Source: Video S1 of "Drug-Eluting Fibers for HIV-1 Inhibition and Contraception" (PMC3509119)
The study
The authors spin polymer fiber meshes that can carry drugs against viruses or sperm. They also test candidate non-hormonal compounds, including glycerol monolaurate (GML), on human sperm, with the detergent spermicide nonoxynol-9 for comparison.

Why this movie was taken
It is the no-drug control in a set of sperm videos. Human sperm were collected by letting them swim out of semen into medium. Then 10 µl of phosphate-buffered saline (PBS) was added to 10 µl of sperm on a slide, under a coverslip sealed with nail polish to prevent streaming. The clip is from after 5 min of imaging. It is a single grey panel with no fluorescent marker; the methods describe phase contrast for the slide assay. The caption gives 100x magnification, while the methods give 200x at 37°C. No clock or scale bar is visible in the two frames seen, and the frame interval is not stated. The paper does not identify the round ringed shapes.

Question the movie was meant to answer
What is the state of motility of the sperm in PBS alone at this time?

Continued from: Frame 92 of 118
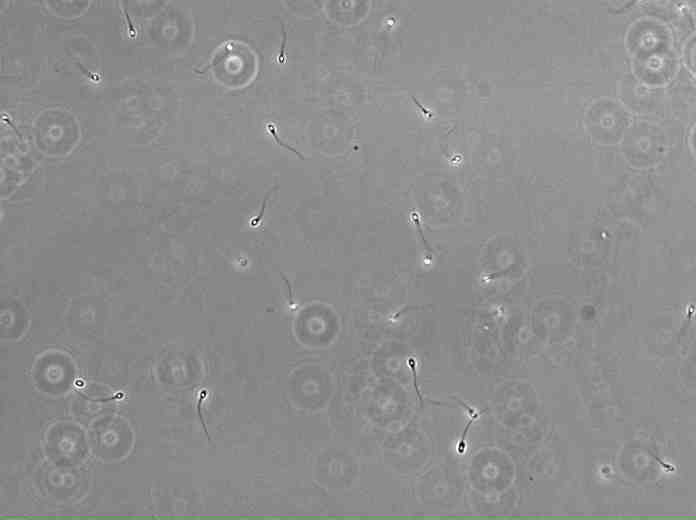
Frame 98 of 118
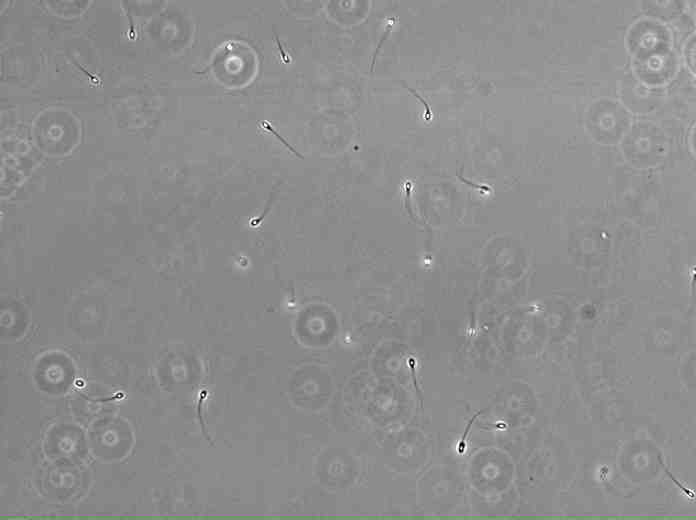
Sperm in PBS keep swimming at much the same pace, and one shows how beating turns into travel. The cell climbing past the stationary bright-headed sperm swings its head left and then back upward, repeatedly, while gaining over half a cell length. The yaw is probably the head recoiling against each dynein-driven bend of the flagellum.

The two blurred swimmers that passed on opposite courses draw farther apart, and a third descends between them by about a cell length, so propulsion also persists out of focus. Another swimmer sharpens as it advances right of centre, probably changing depth. The slow one at the curved, probably immotile sperm pulls clear without shifting it.

At the top, a sperm whose head stays put shows a sharp tail in one frame and a faint or differently bent one in the next. Its tail is probably beating in and out of the focal plane around a held head, as it did in earlier frames. Other tethered cells still beat, and the sperm reaching toward the bright oval is unchanged. Motility remains mixed, without visible decline.

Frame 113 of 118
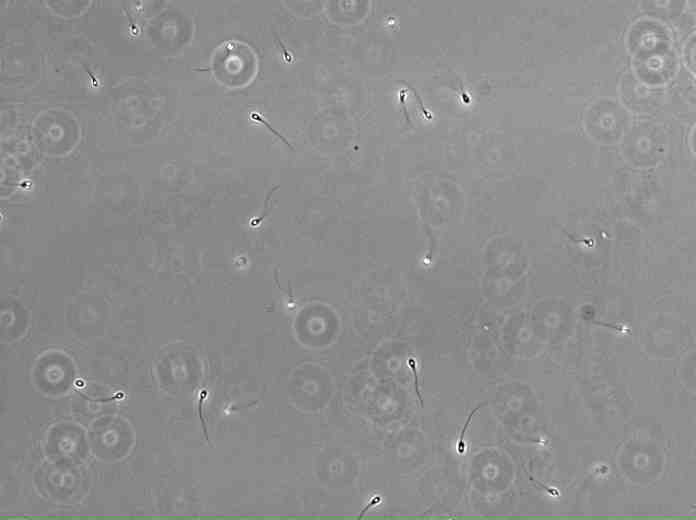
Sperm in PBS are still swimming well near the end of the clip, with several covering about one and a half to two and a half cell lengths. The climbing swimmer, still yawing, draws alongside a sperm whose head stays put while its tail swings. Another swims down from the top, and a blurred one crosses the lower middle toward the left.

Path shape varies between cells. The descending blurred sperm curves sideways past the tail of the curved sperm near the lower edge, and the slow swimmer there turns downward. Uneven beating or contact with the glass could cause either turn. Just as the blurred sperm passes, the curved cell swings by about 7 degrees around its head, which brings its total turn to about 20 degrees since the field came to rest. Its tail shows no travelling bend, so it still looks immotile, but it is pinned only at the head. The passing swimmer or its flow may have pushed it. From other work, tethered human sperm also revolve about the head when their beat is asymmetric (PMC5680276), but no beat is seen here.

At the top, the head-fixed sperm's tail keeps fading and returning as it beats through focus. Other tethered cells still bend their tails, so dynein remains active without propulsion. The sperm reaching toward the bright oval is unchanged. Motility remains mixed, and PBS with confinement causes no visible decline over these frames.

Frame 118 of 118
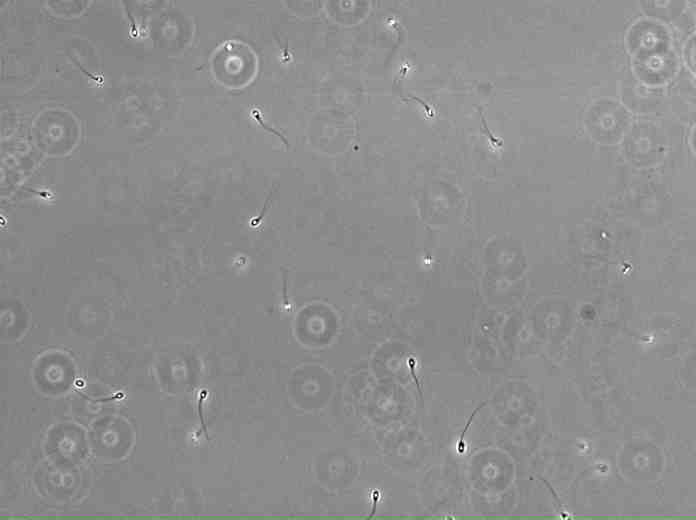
Sperm in PBS are still swimming at the end of the clip. The climbing swimmer draws about half a cell length past its neighbour, whose head stays put while its tail swings, so that encounter too ends without firm adhesion. The swimmer descending to their right gains about a cell length, and another passes a small stationary bright body before its tail fades, probably by leaving the focal plane. At lower left, a blurred swimmer crosses a stationary sperm's tail and emerges beyond it, while others move on separate headings.

At the top, the head-fixed sperm's tail shows again, as expected if it is still beating in and out of focus. The sperm reaching toward the bright oval is unchanged, and the curved one near the lower edge still shows no beat.

In the fields sampled, PBS thus leaves many sperm progressively motile, with others beating in place and a few apparently immotile. Dynein drive, and by inference ATP supply and membrane integrity, persists without visible decline, though this short clip cannot measure the motile fraction.

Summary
Human sperm swim when flagellar dyneins, fuelled by ATP, slide microtubule doublets into travelling bends; known work shows this depends on an intact membrane. No clock is visible and the frame interval is unknown, so times are frame numbers within a clip taken after 5 min of imaging.

In the first steady field (frames 4 to about 13), about eight sperm swam head-first on separate headings, others beat in place, and some stayed still. Slide movement (frames 2 and 14-16) then brought in a new field, which showed the same mixture from frame 17 to 118. There, swimmers crossed cell lengths, turned, yawed and passed neighbours without lasting attachment. Swimmers passing in opposite directions (frames 51-60 and 86-92) rule out flow. Several sperm swung their tails with heads nearly fixed, probably stuck to glass. One cell kept its position and tail shape throughout, and a second showed no beat but turned about 20 degrees around its head. Travelling cells kept a median pace near one cell length in seven or eight frames from the start of this field to its end. I infer persistent ATP supply and membrane integrity; neither was measured.

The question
After 5 min in PBS, many sperm are motile and progressive (roughly 7 to 15 travelling at once in the second field), a comparable number beat without travelling, and a few appear immotile. The movie answers clearly whether sperm swim, best in frames 19-118, especially 35, 51-60, 86-92 and 98-118; frames 4-13 support it in another field. Frames 2 and 15 are no use because the slide was moving. In the companion clips with nonoxynol-9 and both GML doses, I found no sperm swimming on its own path. In the 0.5% GML clip everything drifted in parallel, unlike the scattered paths here.

The movie answers only partly how motile the sample is. Swimmers enter, leave and change focus, stuck live cells can resemble immotile ones, and speeds need the frame interval and scale. Without an earlier PBS clip, it cannot exclude decline before this point.

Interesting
1. Several sperm beat with heads held nearly still (for example, frames 51 and 60), one so weakly that it first passed for immotile. Adhesion could hide live cells from counts based on travel. I am confident of the beating, less so of adhesion. In other work, lowering albumin left many human sperm tethered to glass by the head (PMC5680276), so albumin-coated glass should free them, and a viability dye would show whether the still cells are alive.

2. One lower-left swimmer threw its tail into deep hooks again and again from about frame 56 until it left near 86, travelling at roughly half to two thirds of the usual pace. This could be calcium-driven hyperactivation, or just drag or partial sticking. My confidence is low, from one cell. Faster imaging with a calcium indicator and a CatSper inhibitor could test it.

3. Swimming speed varies widely. One sperm near the centre crept only about two cell lengths from frame 17 to 118, while others covered up to two and a half between frames 98 and 113. Another at lower right crept with a fixed bend behind its head until about frame 72, straightened as a neighbour swam past, and then moved several times faster. I am fairly sure of the spread and of that change, unsure of the causes: weaker beating, lower ATP, a locked bend or drag at the glass. Single-cell beat tracking with mitochondrial-potential dyes and depth measurement could separate these.

